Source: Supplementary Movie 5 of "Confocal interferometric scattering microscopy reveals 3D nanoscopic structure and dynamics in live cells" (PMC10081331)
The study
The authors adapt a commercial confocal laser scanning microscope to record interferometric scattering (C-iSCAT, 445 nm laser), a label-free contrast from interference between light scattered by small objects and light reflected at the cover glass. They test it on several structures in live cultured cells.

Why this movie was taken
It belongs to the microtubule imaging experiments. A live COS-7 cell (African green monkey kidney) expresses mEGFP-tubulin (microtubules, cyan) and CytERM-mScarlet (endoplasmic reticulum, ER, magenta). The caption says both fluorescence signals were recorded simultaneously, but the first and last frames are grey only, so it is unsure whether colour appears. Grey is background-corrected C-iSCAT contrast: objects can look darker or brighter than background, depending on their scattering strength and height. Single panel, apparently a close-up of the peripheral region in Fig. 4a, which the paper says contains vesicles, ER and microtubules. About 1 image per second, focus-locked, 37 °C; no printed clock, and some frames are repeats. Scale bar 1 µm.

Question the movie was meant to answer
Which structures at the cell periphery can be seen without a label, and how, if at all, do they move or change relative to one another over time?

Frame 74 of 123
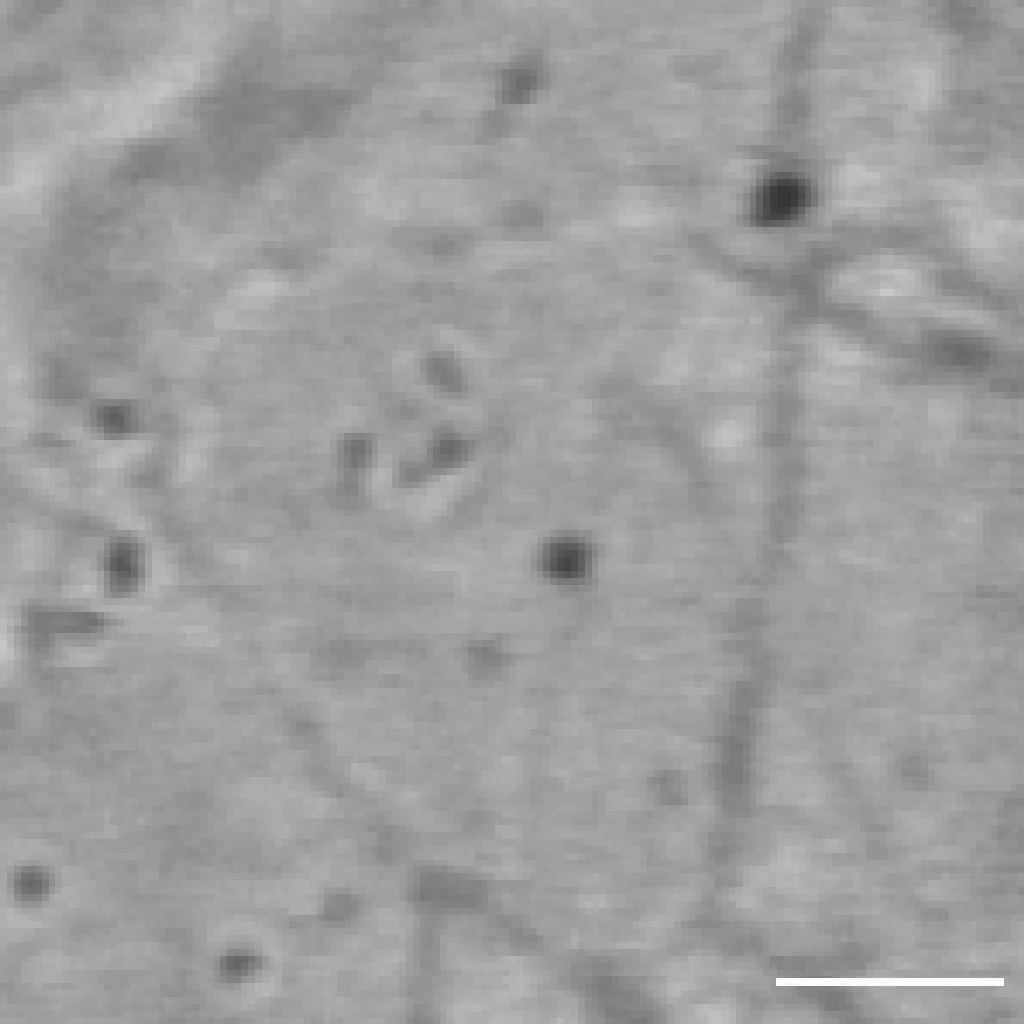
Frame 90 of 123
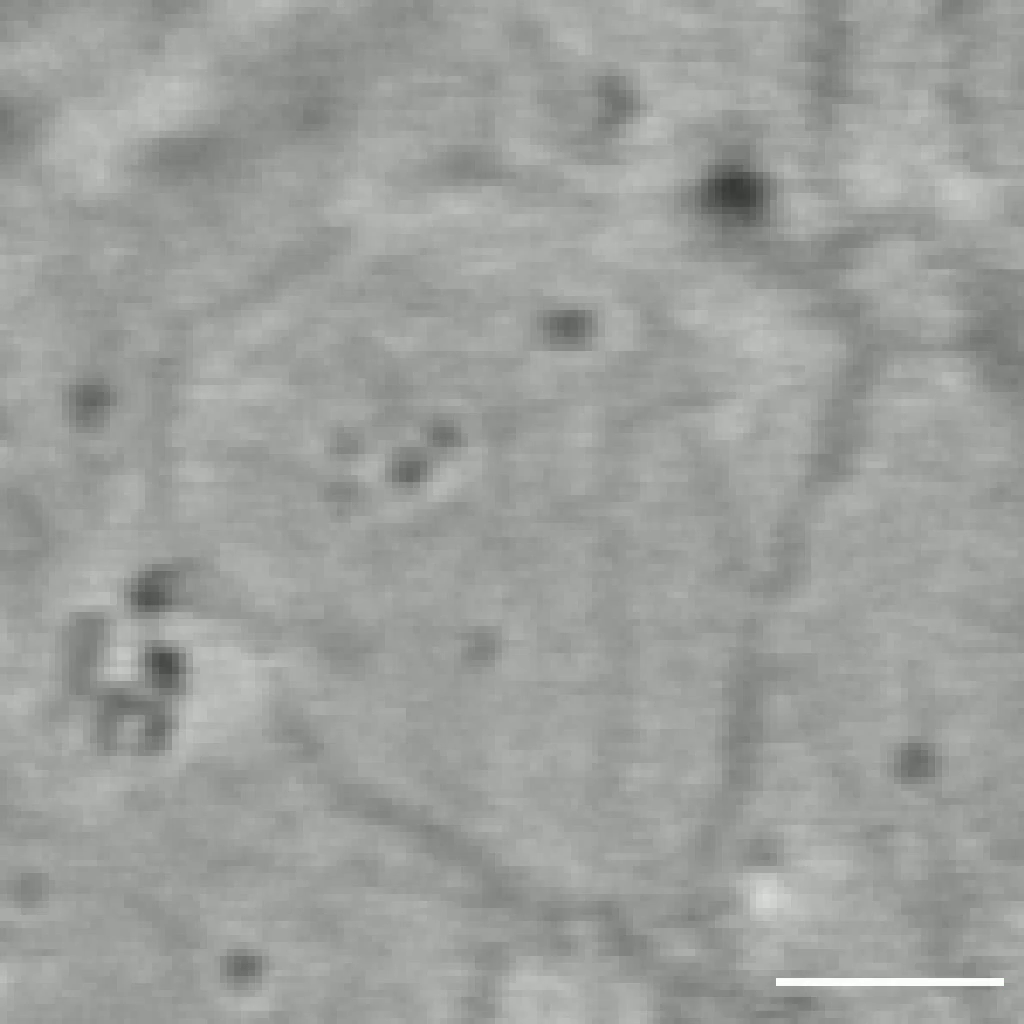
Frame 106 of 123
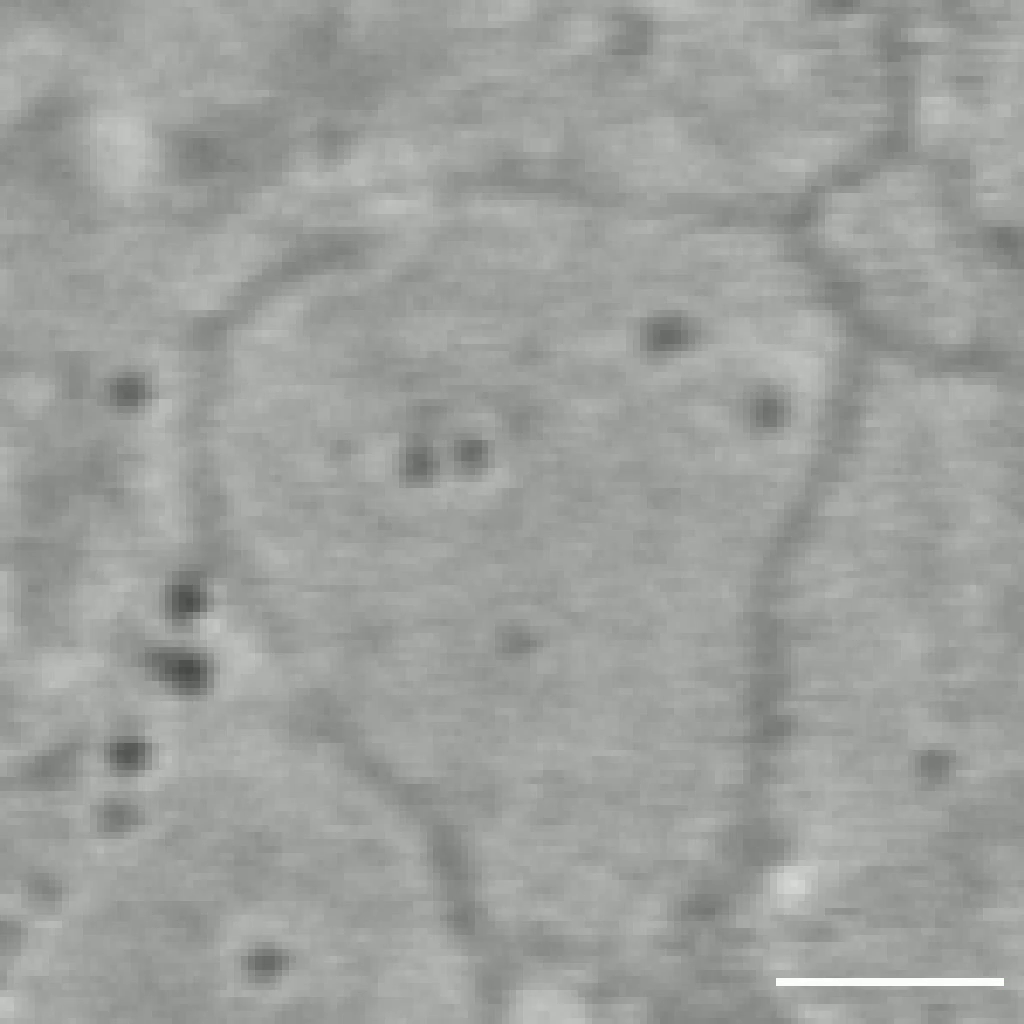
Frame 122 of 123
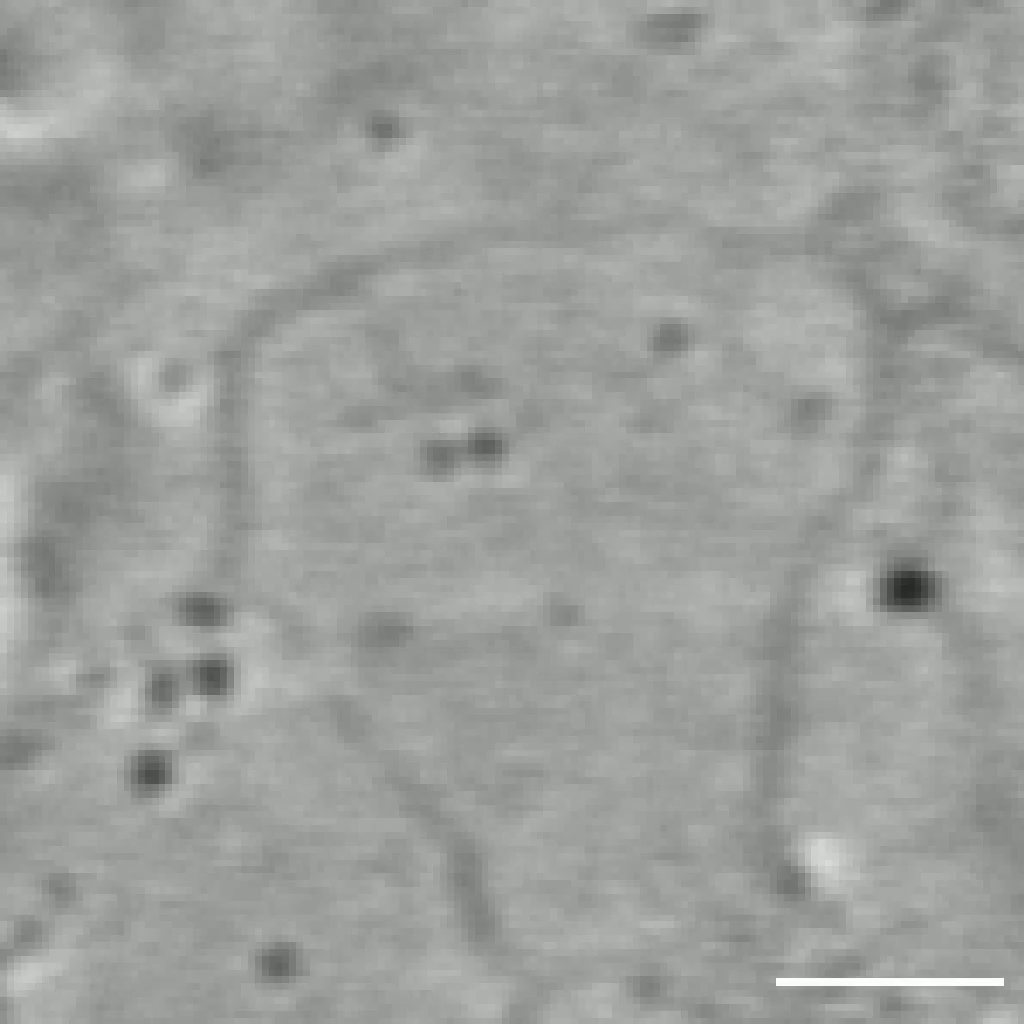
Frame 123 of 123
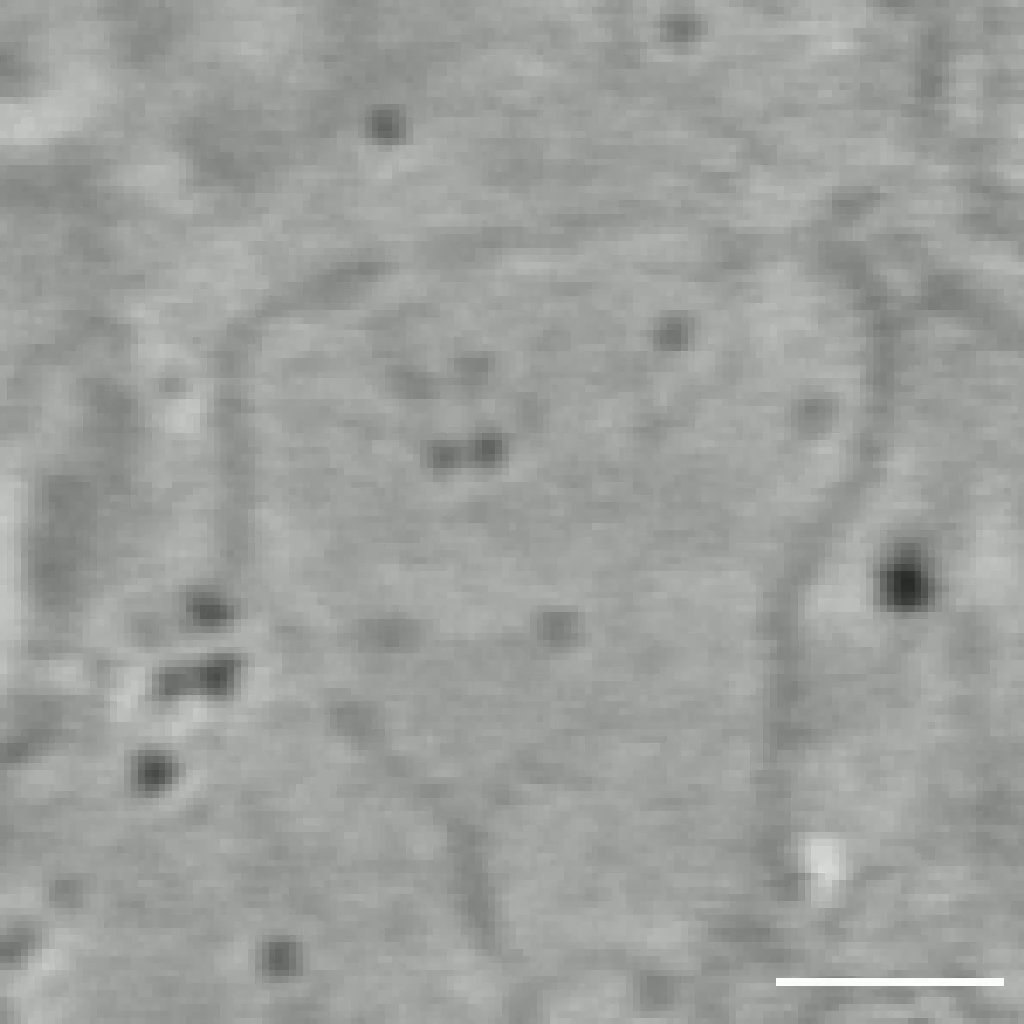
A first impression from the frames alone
A bright particle is replaced by a dark one at almost the same place: possible contrast inversion of a single vesicle moving in height. In frames 74-88 a compact bright spot sits beside the long tubule. It is barely visible at 90-91. By frame 95 a dark particle occupies nearly the same place (within roughly 0.1 µm by eye) and stays there. The notes described the dark particle as newly emerging and did not connect it to the bright spot. Interferometric contrast is known to change sign with axial position, so one vesicle could have moved vertically through a null without travelling sideways. If so, apparent births and losses of vesicles in this movie may be nanometre-scale height changes near the basal membrane. Replacement of one particle by another, or a fading halo, remains possible.

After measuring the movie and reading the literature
A bright speck turns dark near one spot
In a label-free movie of a living cell, one bright speck beside an internal membrane tube fades over about four seconds and a dark speck grows within about 0.1 micrometre of it, which is what one small particle would look like if its height shifted slightly, although a second particle taking its place has not been ruled out.

The change the reader saw is real, at one site, once. What caused it is not proved: no vesicle marker or focal stack covers the event.

Frames 1-66 are one still shown with and without colour; the live sequence is frames 67-123, about one image per second. Left of the long endoplasmic reticulum tubule, a compact bright spot builds from frame 71 and persists to 88. It dips at 89, partly returns at 90 and 91, is replaced by a faint dark smudge at 92 and is clearly dark from 93. The signed amplitude at one point runs +27, +1.5, +16, +5.5, -12, -31, -36, -50 over frames 88-95 (noise sd 5.3). Movie 4, the same recording, shows the same change, and a distant dark particle stays stable.

Light scattered by a small particle interferes with light reflected at the glass, so a small height change can turn bright into dark. One particle doing so would explain the gapless switch, the similar size and the 67-83 nm offset. No dark particle was detected approaching from the side. How far it would have moved is uncertain, perhaps 50-160 nm depending on the calibration assumed, in an unknown direction.

Three measurements go against this. The spot steps about 100 nm at the switch, whereas the bright spot had moved at most 47 nm in any two earlier frames, although the dark one moves up to 113 nm. At frames 89 and 91 weak bright and dark components appear side by side, which happened in 0 of 18 earlier bright frames and in 3.1% and 1.6% of quiet placements. And across the movie only 3 of 44 vanishing bright tracks were followed nearby by a new dark one, against 0.98 expected by chance (p = 0.065; at 200 nm, 4 against 3.12, p = 0.38). I therefore put the height-change reading of this one particle at 60% and replacement by a second particle at 28%. The wider idea, that particle births and losses here are mostly height changes, is not supported.

The source paper does not mention this particle: Fig. 4 marks only a moving cargo. It does report the phenomenon: contrast inversion of a clathrin-coated pit in Fig. 5d,e, read as axial movement, and inversions of an ER sheet in Fig. 3k. I tracked one dark-to-bright inversion in Movie 9. What remains is one unlabelled, bright-to-dark example of a known effect.

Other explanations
1. Replacement by a second particle, about 28%. FOR: coexistence hint at 89 and 91, ~100 nm step, movie-wide excess not significant. AGAINST: chance for one chosen site is about 0.018 using the local birth rate (11 dark births within 1 µm; 120 nm, 6 frames) and 0.016 movie-wide, but the site was picked after the fact and the local count includes this event; no lateral arrival detected. A second particle rising vertically would look the same.
2. No height change, but altered size, shape or composition, or a changing local background as the tubule and bright haze move, about 8%. FOR: tubule bends and haze shifts. AGAINST: compact spot after local plane removal. Not separately testable here.
3. Fading halo of the tubule, about 3%. AGAINST: spot is compact, separate from the haze, and the dark particle moves for 30 frames.
4. Focus jump, display scaling or repeated frames, about 1%. AGAINST: checks (one reference particle only).

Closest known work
Nearest: PMC10081331 (opened, source): contrast inversion of one clathrin-coated pit in a COS-7 cell on the same instrument, read as height change. Same phenomenon and reading; differs in having a clathrin label, another cell, and (Movie 9) dark-to-bright direction. Left as new: only one unlabelled, bright-to-dark example at the periphery beside an ER tubule.
PMC10645962 (opened, passages): unlabelled cargos in COS-7 appear as bright and dark spots, mainly lateral tracking; no single-particle inversion in the passages returned.
PMC13194982 (opened, passages; commentary): positive and negative contrast encode nanometre-scale axial position of organelles.
PMC12618536 (opened, passages): slight axial motion changes the phase of back-scattered light; different method.
PMC11544927 (abstract only): 3D iSCAT tracking of nanoparticles.

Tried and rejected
Gain-1.5 sheets saturated the bright spot; contrast re-stretched. First registration to Movie 4 used the wrong scale (r 0.19), values discarded; redone at r 0.92. Large bright spot in Movie 9 found to have no dark predecessor. Candidate second inversion, main movie upper left: weakens from about -19 to about -6 by 118, then only an off-centre bright ring: not counted. 'Bright LR' track locked onto the scale bar: discarded. Movie-wide pairing of bright ends with dark births did not significantly exceed shuffled chance (first version a check, where the 3 bright-to-dark pairs were at 88, 58 and 29 nm and many bright tracks looked like halo fragments).

